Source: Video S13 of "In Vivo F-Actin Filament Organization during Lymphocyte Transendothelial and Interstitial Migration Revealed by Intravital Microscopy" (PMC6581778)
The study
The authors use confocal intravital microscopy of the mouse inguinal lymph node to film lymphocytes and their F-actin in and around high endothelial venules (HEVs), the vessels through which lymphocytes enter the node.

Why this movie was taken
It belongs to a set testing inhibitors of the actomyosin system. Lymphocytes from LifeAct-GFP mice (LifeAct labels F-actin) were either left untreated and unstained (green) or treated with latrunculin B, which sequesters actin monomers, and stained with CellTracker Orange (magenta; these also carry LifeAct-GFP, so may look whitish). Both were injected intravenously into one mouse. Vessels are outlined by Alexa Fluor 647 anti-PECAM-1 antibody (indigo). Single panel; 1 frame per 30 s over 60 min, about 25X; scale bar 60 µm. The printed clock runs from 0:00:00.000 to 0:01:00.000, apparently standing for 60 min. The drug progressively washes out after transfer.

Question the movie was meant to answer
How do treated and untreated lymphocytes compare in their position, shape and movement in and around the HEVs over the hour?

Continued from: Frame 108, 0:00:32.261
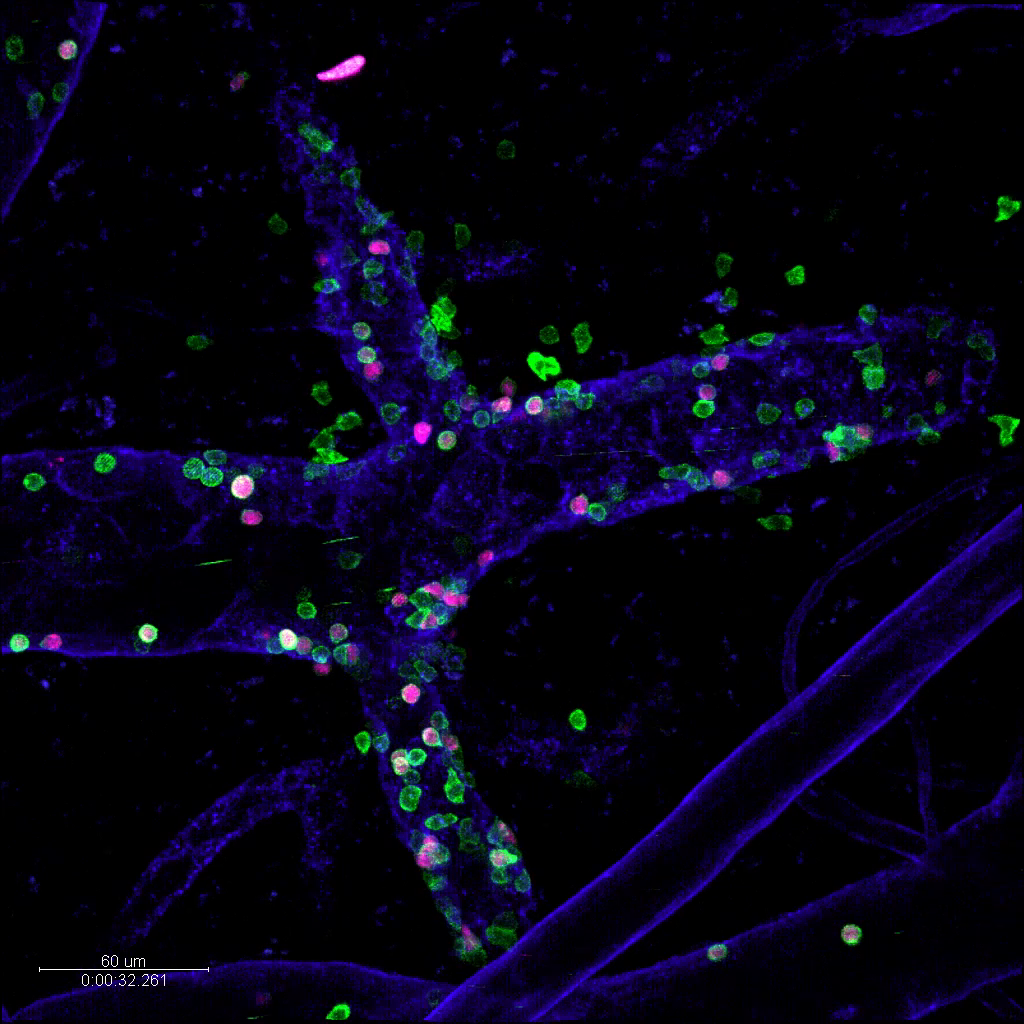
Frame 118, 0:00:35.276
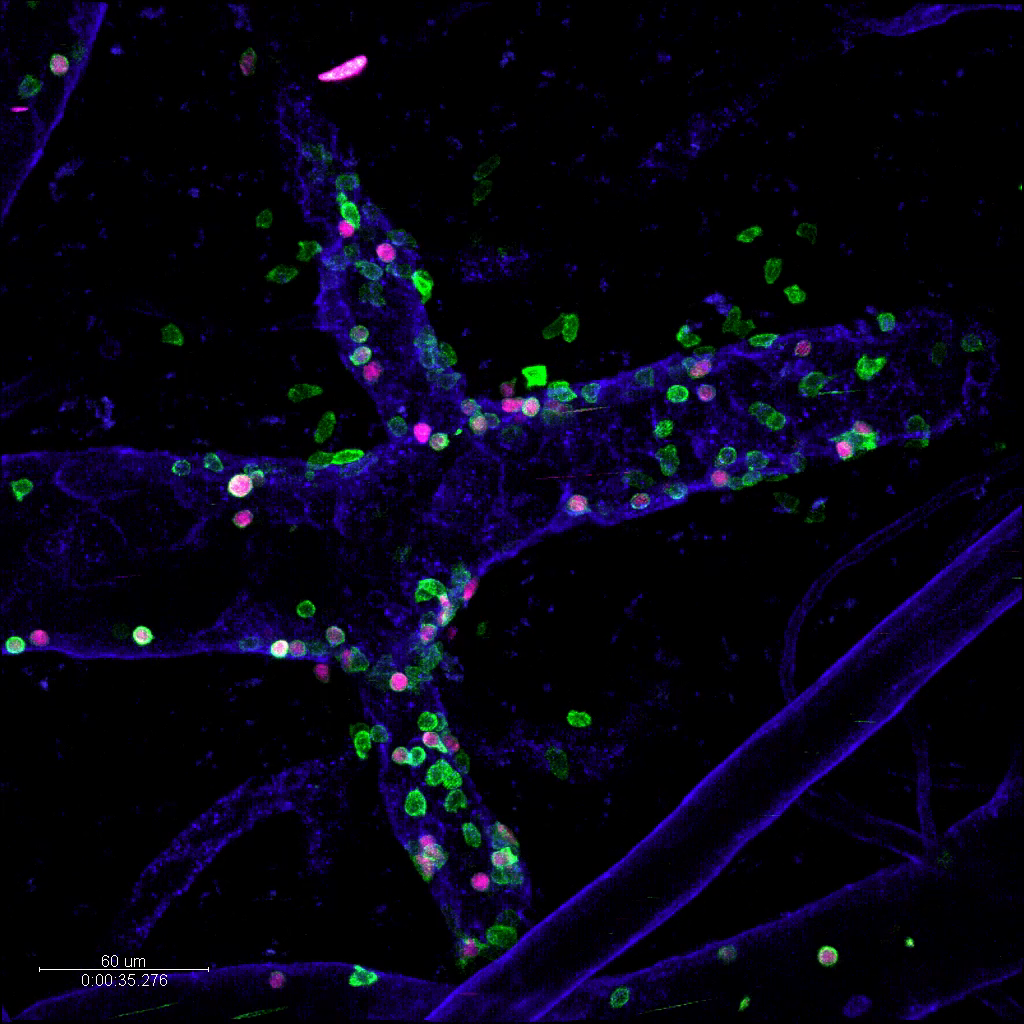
Untreated lymphocytes are still crossing the HEV and moving in the tissue, while treated ones mostly remain at the adhesion step. Two untreated cells that overlay the left wall of the upper-left branch are replaced by two just outside it, probably completing exit. A bright one travels about 12 µm along the opposite wall, lengthening and then compacting, as expected when F-actin drives crawling.

Treated cells at the upper junction and upper-left branch barely move. Those on the trunk slip 1–5 µm away from the junction, one in the lower branch shifts about 6 µm toward it, and one in the large lower vessel about 11 µm, still favouring drag. A treated cell on the trunk's lower wall lasts only about a minute, but round untreated cells also vanish from the trunk, so weak early attachment is not drug-specific.

Beyond the upper-left branch tip, a faint treated cell moves about 7 µm, apparently outside the vessel: possible, unproven recovery.

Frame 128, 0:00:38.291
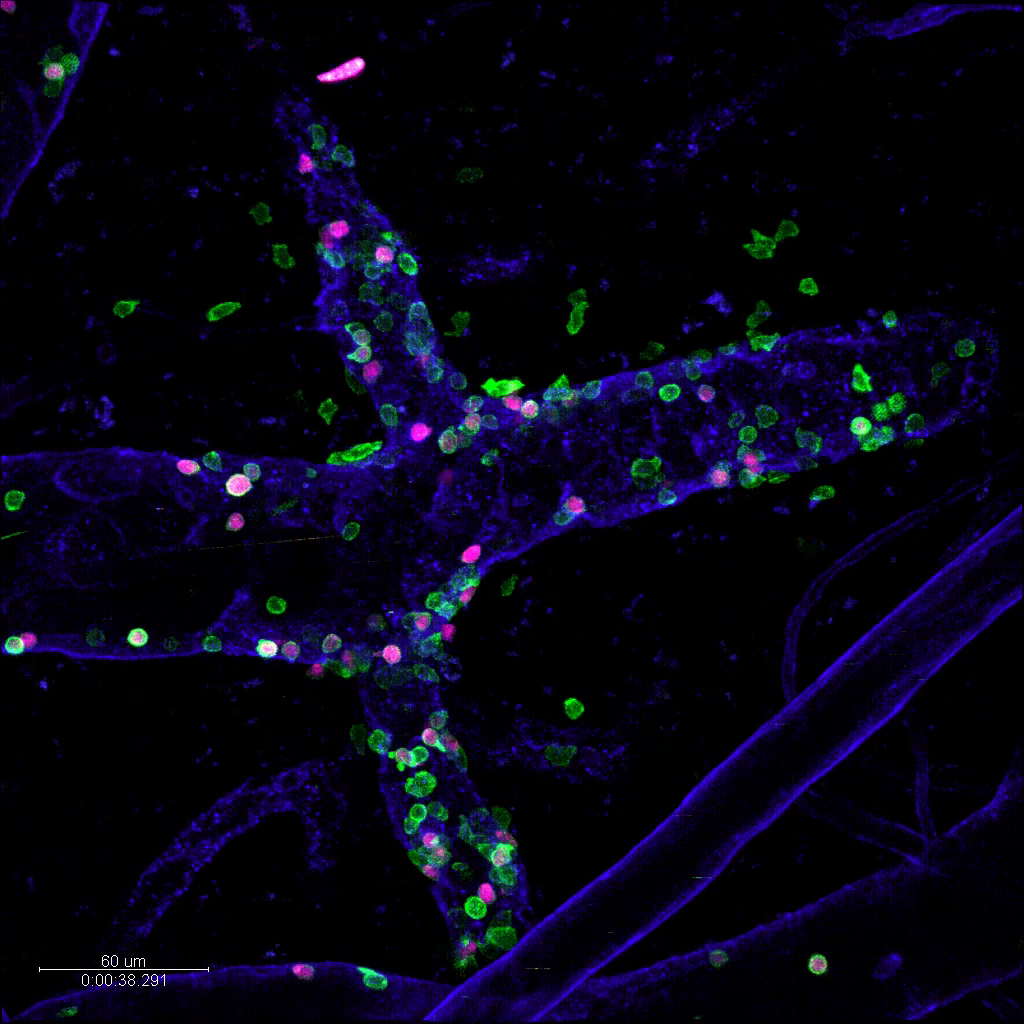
Untreated lymphocytes have now completed exit from the upper-left branch. The two last seen just outside its left wall move away through the tissue, one elongating and covering about 24 µm and the other about 9 µm, as expected of F-actin-driven interstitial migration.

Treated cells still adhere without clear crawling. New ones lodge near the tip of that branch, on the trunk's upper wall and where the right-hand and lower branches meet. The last slips about 9 µm down the wall within a minute of arriving and becomes oval, suggesting shear can elongate a weakly anchored cell. Another slides steadily about 10 µm out of the lower branch, while several neighbours hold. A treated pair near the right-hand tip disappears, probably released.

In the large lower vessel, cells on either side of the crossing vessel slide toward each other, so drag would require converging flows; residual crawling remains possible. The faint treated cell beyond the upper-left tip moves slightly, then is lost, leaving recovery unproven.

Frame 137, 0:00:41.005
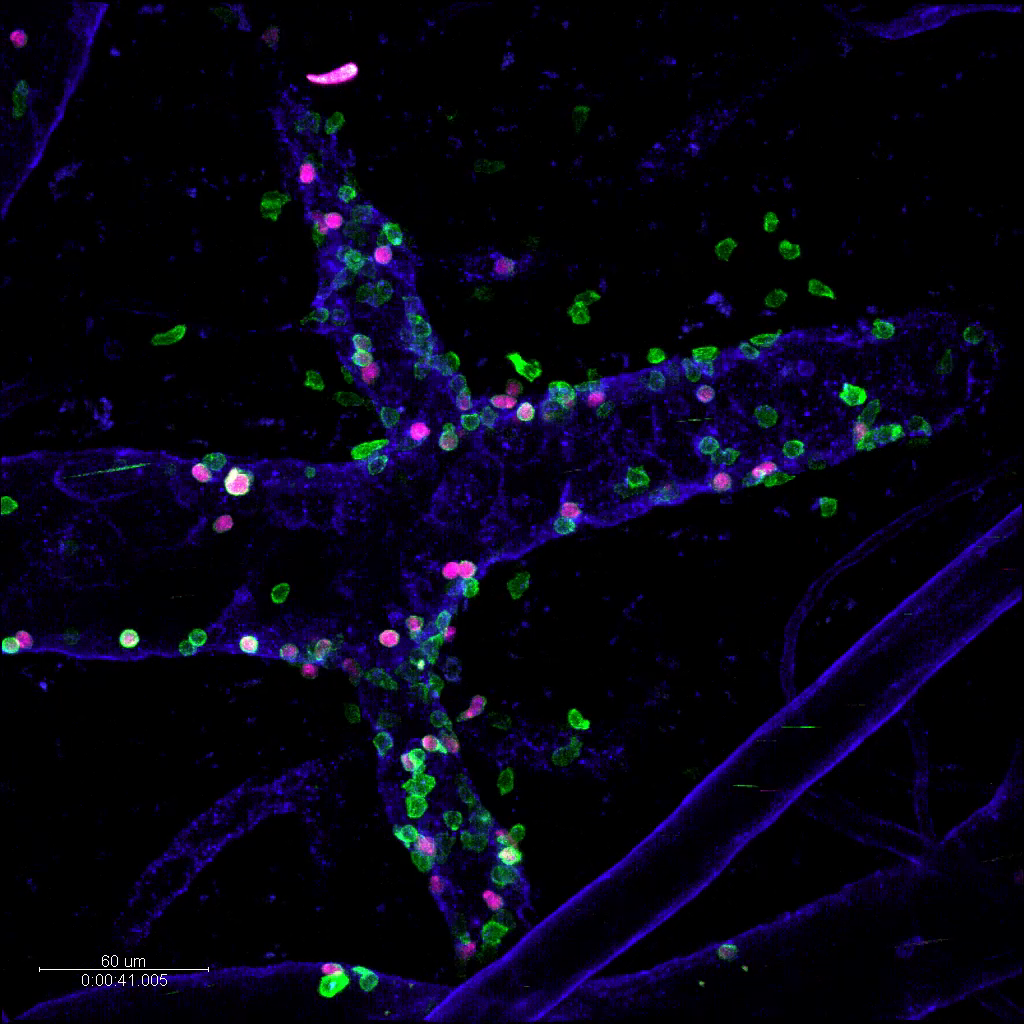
A treated lymphocyte now appears to cross the HEV wall, the clearest sign so far that some treated cells can migrate. At the lower branch it first straddles the wall beside a round untreated cell. A minute later it is outside the PECAM-1 outline, and it ends elongated, about 9 µm further out, with a tail pointing back to the wall. Flow cannot do this once it is outside, so it has probably kept or regained some actin-driven motility. The flattened view does not show the passage itself.

A treated cell on the trunk's upper wall moves about 5 µm toward the junction, opposite to a nearby treated cell drifting 4 µm away. Drag alone fits poorly unless local flow reverses, so weak crawling is plausible. Such behaviour is limited: many treated neighbours still hold, and one at the lower junction slips about 9 µm toward the trunk.

Untreated lymphocytes keep remodelling and migrating. The bright one where the upper-left and right-hand branches meet goes from flattened along the wall to upright, then angular and about 10 µm off it, probably through actin-driven protrusion. Another covers about 20 µm of tissue. Capture is still fragile: a group of bright, round untreated cells lodges low in the trunk and is gone within a minute or two.

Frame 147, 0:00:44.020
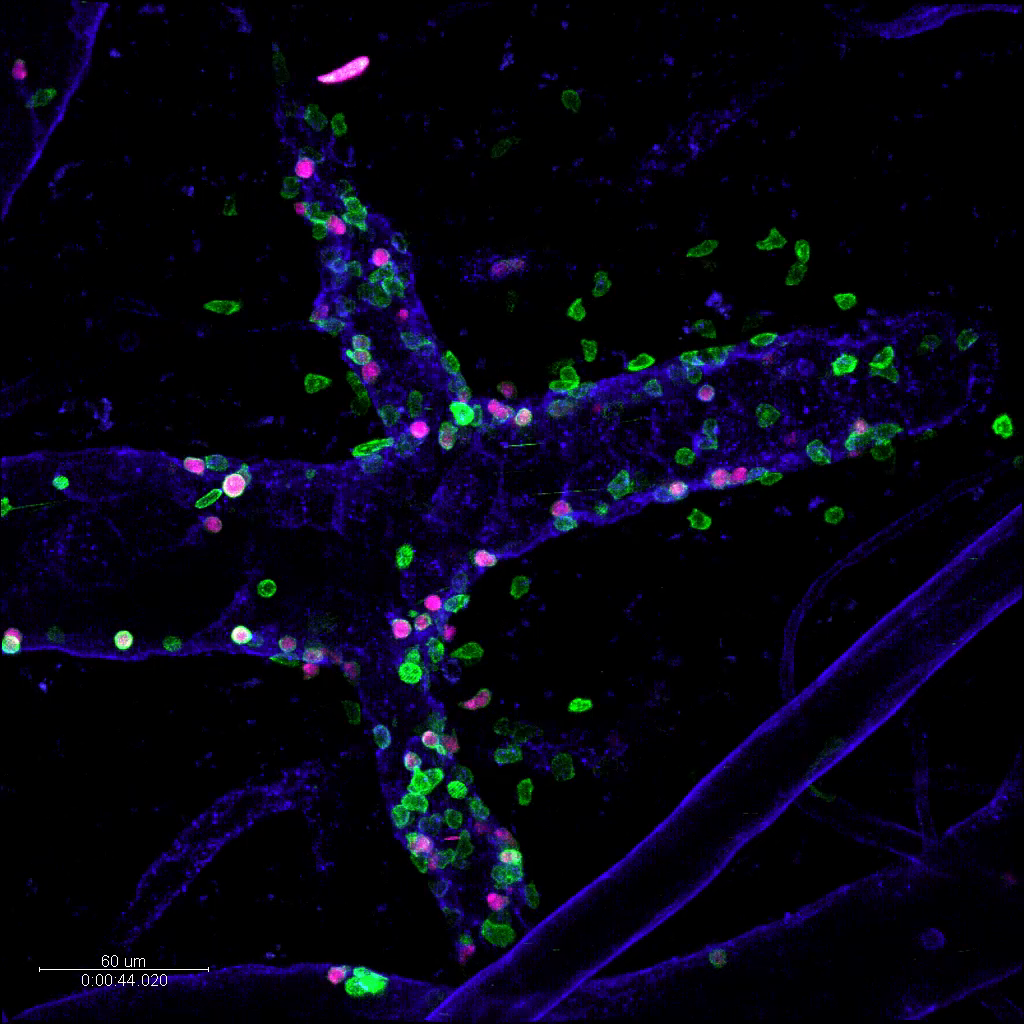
One treated lymphocyte now crawls against the inferred flow, making some motility in treated cells more likely. It has just lodged at the corner between the right-hand and lower branches, touching another treated cell, and it follows the wall about 7–8 µm into the right-hand branch. Its neighbour goes about 13 µm the other way, continuing the slide down the right-hand branch's wall that brought it to the corner, so drag can explain that one. Upstream movement fits weak actin-driven crawling better, unless blood recirculates at the corner; in other work, T cells crawl upstream through LFA-1 and ICAM-1 (PMC6527389).

Motility is uneven. On the right-hand branch's lower wall, one treated cell still slides about 8 µm toward the junction while a new one lodges downstream. Both treated cells on the trunk's upper wall now shift 2–4 µm away from the junction, so the earlier opposite step was not sustained. The elongated cell outside the lower branch reorients but moves only about 3 µm.

Untreated cells still travel farther: one crosses about 21 µm of tissue toward the upper-left branch, and another appears beyond the right-hand branch's lower wall, from exit or deeper tissue. Bright, round untreated cells also arrive at the junctions, showing that capture continues.

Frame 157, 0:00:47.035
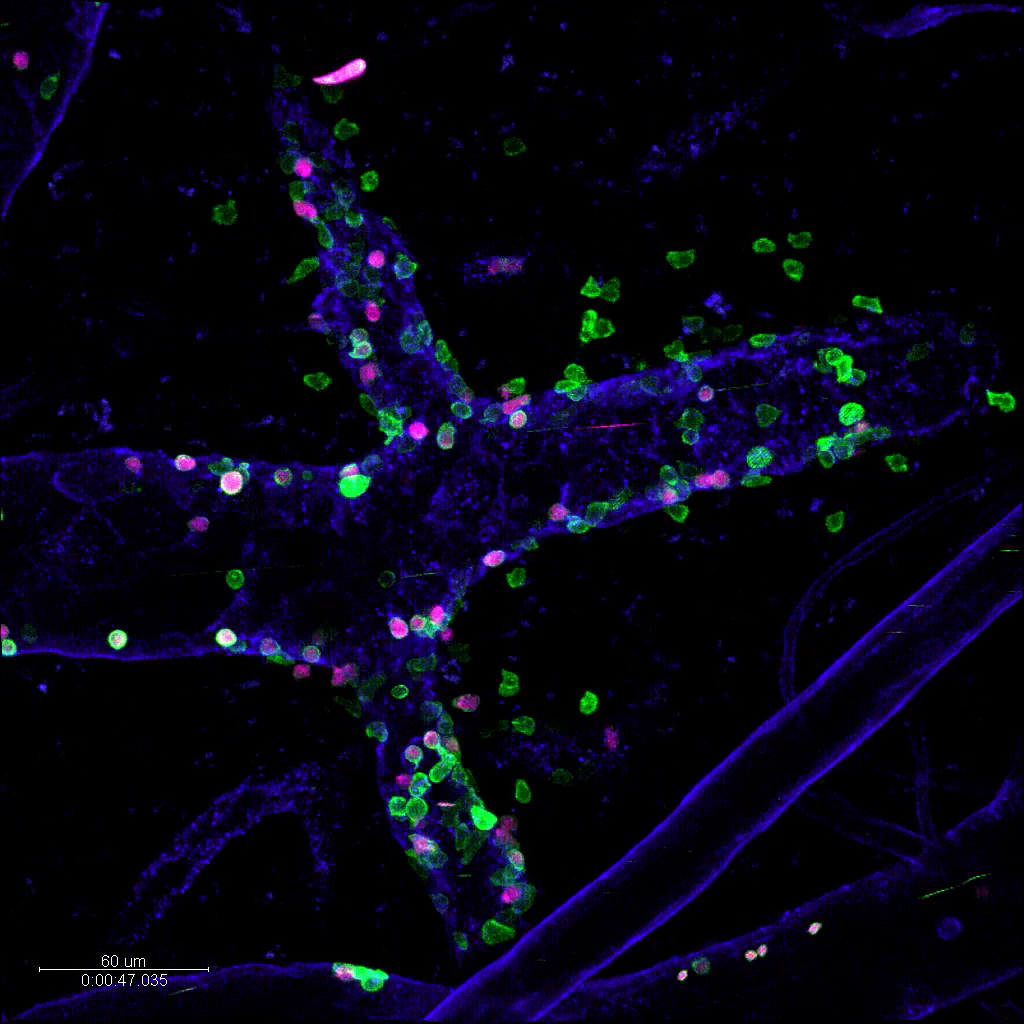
Upstream crawling persists in one treated lymphocyte, supporting partial motility, perhaps as the drug washes out. The treated cell at the corner of the right-hand branch moves another 3–4 µm into it, while its former partner settles about 4–5 µm further into the lower junction, which drag along the wall might still explain. At the upper junction, a treated profile lengthens and moves about 6 µm toward the right-hand branch as a touching neighbour drifts the other way. Uniform drag explains that poorly, but the lengthening may be two touching treated cells coming into line.

Most of the treated cells still slip or hold. A pair on the right-hand branch's lower wall slides 5–7 µm toward the junction, and several in the trunk shift 2–7 µm away from it; another lodges briefly and is lost.

Untreated cells remain far faster. One runs about 32 µm through tissue to the upper-left branch, roughly 10 µm/min, while another leaves the lower branch's side and travels about 19 µm outward, elongating on the way. Both probably rely on rapid F-actin turnover.

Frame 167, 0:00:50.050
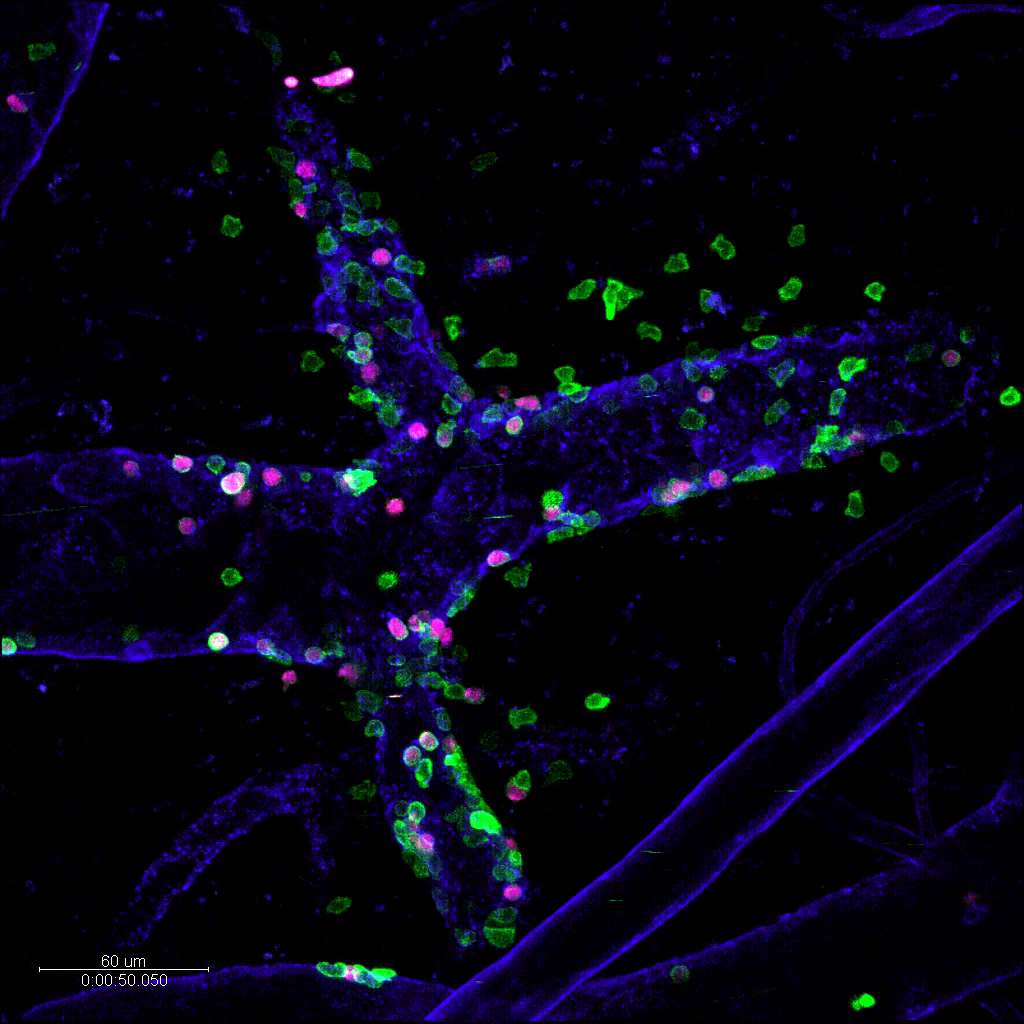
A second treated lymphocyte leaves the lower branch, which strengthens the case for regained motility in a few treated cells. Low on that branch's outer wall, treated signal bulges past the PECAM-1 outline beside another treated cell. A minute later one elongated cell stands clear of the wall, and it travels on to end about 12 µm out, rounded against an untreated cell. This probably completes transmigration, though the flattened view hides the crossing point. The elongated cell that left higher on the branch shifts about 4 µm.

On the endothelium, motility is weaker. At the upper junction, the elongated treated profile moves about 4–5 µm further into the right-hand branch while its neighbour drifts slightly the other way, poorly explained by uniform drag. The upstream crawler at the corner nearly stalls, and two treated trunk cells slip about 4 µm away from the junction. Adhesion is still reversible in both populations: treated cells in the large lower vessel vanish, as does a round untreated cell on the trunk's lower wall, and a bright untreated pair stops only briefly near the lower junction.

Untreated cells again convert arrest into shape change and travel. A bright round one at the trunk's upper corner becomes lobed, probably as F-actin polarises, and another on the right-hand branch's upper wall ends about 13 µm away in tissue, elongated.

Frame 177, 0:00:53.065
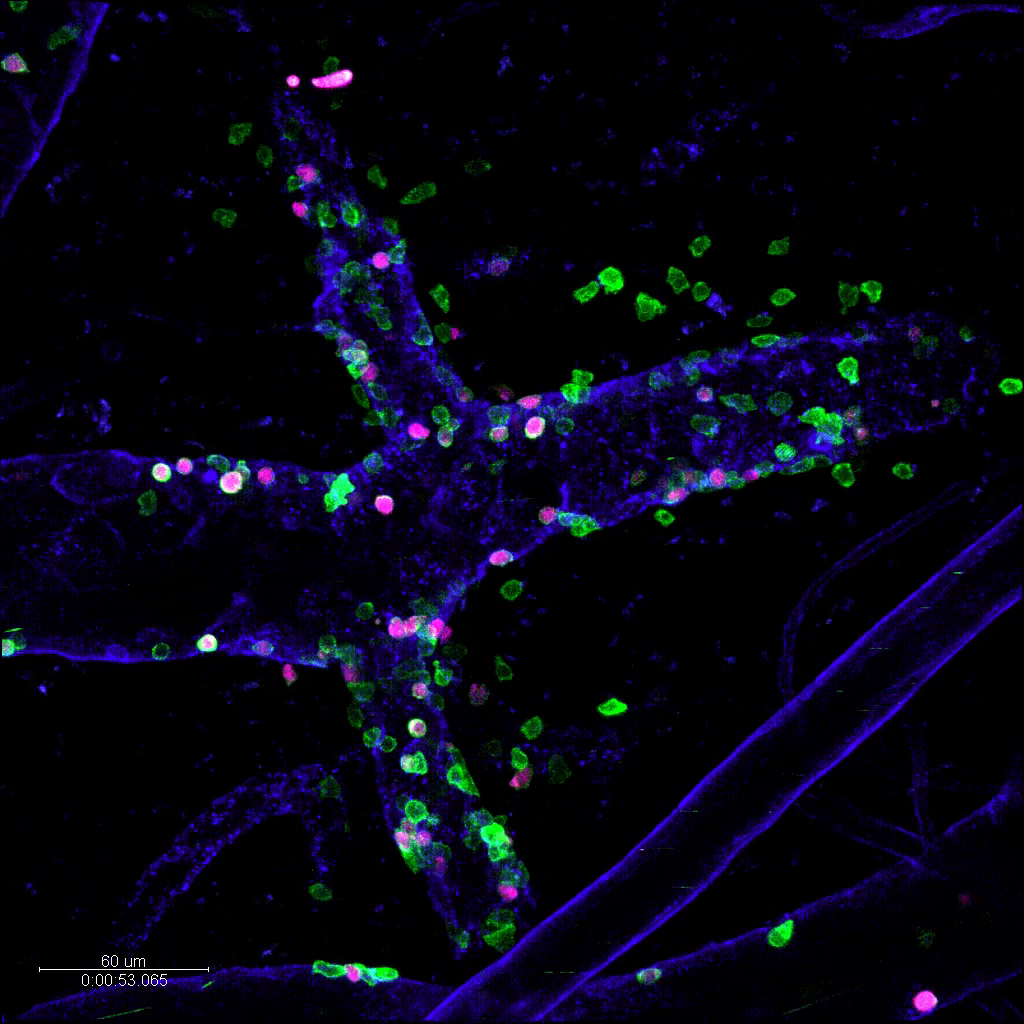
Untreated lymphocytes keep remodelling F-actin and leaving the HEV, and another treated cell may now be crossing the wall. It starts at the right wall of the upper-left branch and ends about 7 µm outward, beyond the PECAM-1 outline, though its profile shrinks as if it were changing depth. The treated cell that recently left the lower branch becomes angular but slows, ending only about 4–6 µm from where it was. Both fit partial motility, which flow cannot explain if they are outside the lumen.

Most treated cells still only adhere: those at the lower junction, at the right-hand corner and on the right-hand branch's lower wall hold, while two in the trunk slip about 4 µm away from the junction. A new one lodges beside the upper junction.

The bright untreated cell at the trunk's upper corner becomes ragged and shifts 6–8 µm, mostly late, probably extending several protrusions. Two round untreated cells in the trunk vanish, one after moving about 11 µm downstream, again suggesting capture before firm arrest. An elongated untreated cell appears outside the upper-left branch, probably after exit.

